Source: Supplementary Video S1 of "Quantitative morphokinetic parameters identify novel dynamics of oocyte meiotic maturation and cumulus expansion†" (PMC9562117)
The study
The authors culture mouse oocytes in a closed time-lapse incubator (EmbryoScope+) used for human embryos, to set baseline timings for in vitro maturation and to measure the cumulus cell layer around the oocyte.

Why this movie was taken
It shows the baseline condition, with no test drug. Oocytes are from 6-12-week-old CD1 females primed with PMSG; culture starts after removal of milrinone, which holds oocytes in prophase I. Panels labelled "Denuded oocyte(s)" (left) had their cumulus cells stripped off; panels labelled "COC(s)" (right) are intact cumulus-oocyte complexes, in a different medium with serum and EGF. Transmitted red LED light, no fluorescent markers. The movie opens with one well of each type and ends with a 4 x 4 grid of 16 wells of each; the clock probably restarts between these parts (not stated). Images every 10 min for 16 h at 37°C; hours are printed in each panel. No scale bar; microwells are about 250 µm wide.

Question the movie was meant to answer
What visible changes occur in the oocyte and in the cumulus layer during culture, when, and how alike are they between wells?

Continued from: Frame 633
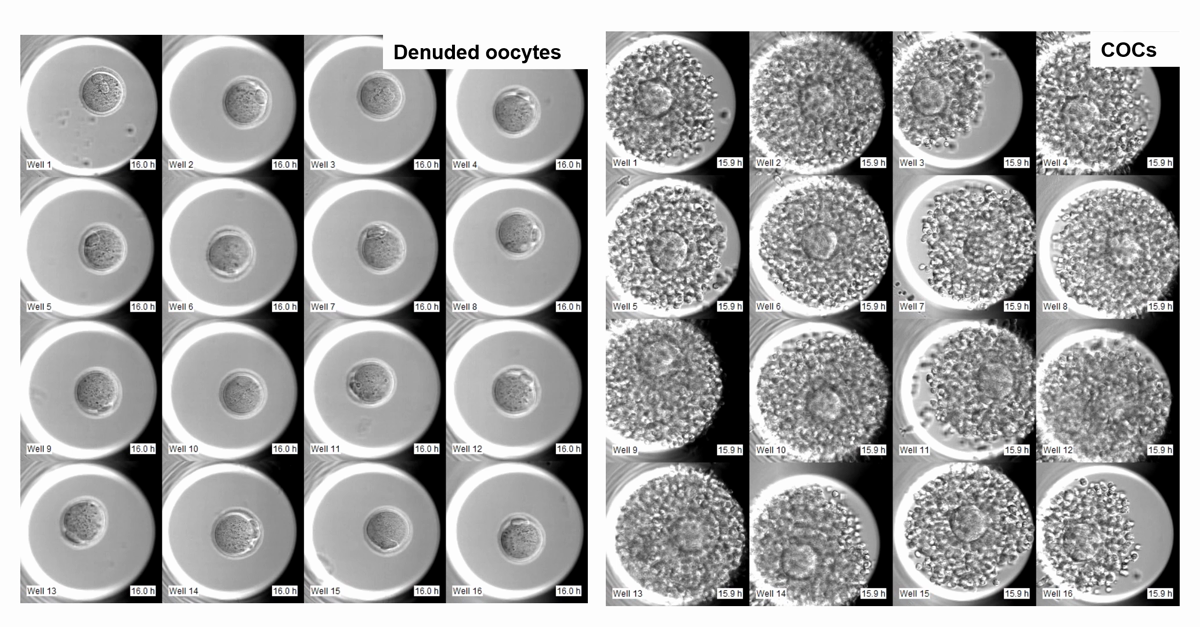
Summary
A mouse oocyte and its cumulus run two programmes side by side. In the oocyte, milrinone removal should let cAMP fall and CDK1 activate. In the single denuded oocyte, the nucleolus vanished between about 0.8 and 1.0 h, a polar body appeared at 8.5–8.7 h, and no further division followed to 16 h, consistent with metaphase II arrest. In the 16-well cohort, every nucleolus was gone by 1.1 h, and a polar body-like lobe appeared in every well between about 7.3 and 9.4 h. Other work in this incubator gives averages of 0.91 h and 8.84 h for these events (PMC11099657).

In COCs, cumulus cells loosened by about 4 h, separated and swelled fastest at roughly 4–8 h, then slowed to a plateau by 12–16 h while inner layers kept loosening. EGF-driven hyaluronan secretion, cross-linked with help from serum proteins, probably explains coats that spread yet stay together. Spindles, CDK1 activity and matrix were not seen directly. Because medium and cumulus differ together, the two sides are not a controlled comparison.

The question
For denuded oocytes the movie answers this well: nucleolus loss (0.4 to 1.1 h) and polar body extrusion (7.3 to 9.4 h across the grid) come in clear order, and the first is tighter than the second. All wells behave alike. Well 6, misshapen early, still extrudes a small body; polar bodies in Wells 1 and 3 are easily missed because they come to lie face-on, and Well 10's leaves view after about 11.5 h. For cumulus, all 16 COCs expand on a similar schedule (0.1, 8.2 and 15.9 h grid frames), but final size varies with starting coat and well space. Full wells hide further expansion, and cumulus hides meiotic stage in COCs, so their maturation times remain unanswered, apart from a nucleolus lost at 0.8–1.0 h in the single COC.

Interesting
Cells appear outside some COCs by 0.8–3 h, before most swelling, and their number differs greatly (many around Wells 11 and 12, few around 7 and 16). In a companion movie, single COCs in 0.1 and 0.5 mM of the hyaluronan-synthesis inhibitor 4-methylumbelliferone also shed cells by about 4 h, though few left at 1 mM. In other work, COCs lacking TSG-6 fail to expand but shed cells that settle on the dish (PMC4661386). Departure may therefore not need an expanded matrix; I am fairly sure of the variation, unsure of the cause. Test: label cumulus, image the floor, and block HAS or EGFR in many wells.

Cumulus over the oocyte separates last, at about 8–11 h in the single COC and after 8.2 h in Well 7. Transzonal projections or late matrix may hold it; I am moderately sure of the order, as focus could contribute. Test: confocal imaging of actin and hyaluronan.

The denuded oocyte's polar body shifts about a quarter-turn within two hours of extrusion, and others in the grid (Wells 1, 3, 11 and 13) also wander. After 9.8 h the cytoplasm hardly turns while the polar body moves on, so it probably slides over the oocyte. If so, polar body position would poorly mark the spindle. Test: track zona beads and live-labelled chromosomes.

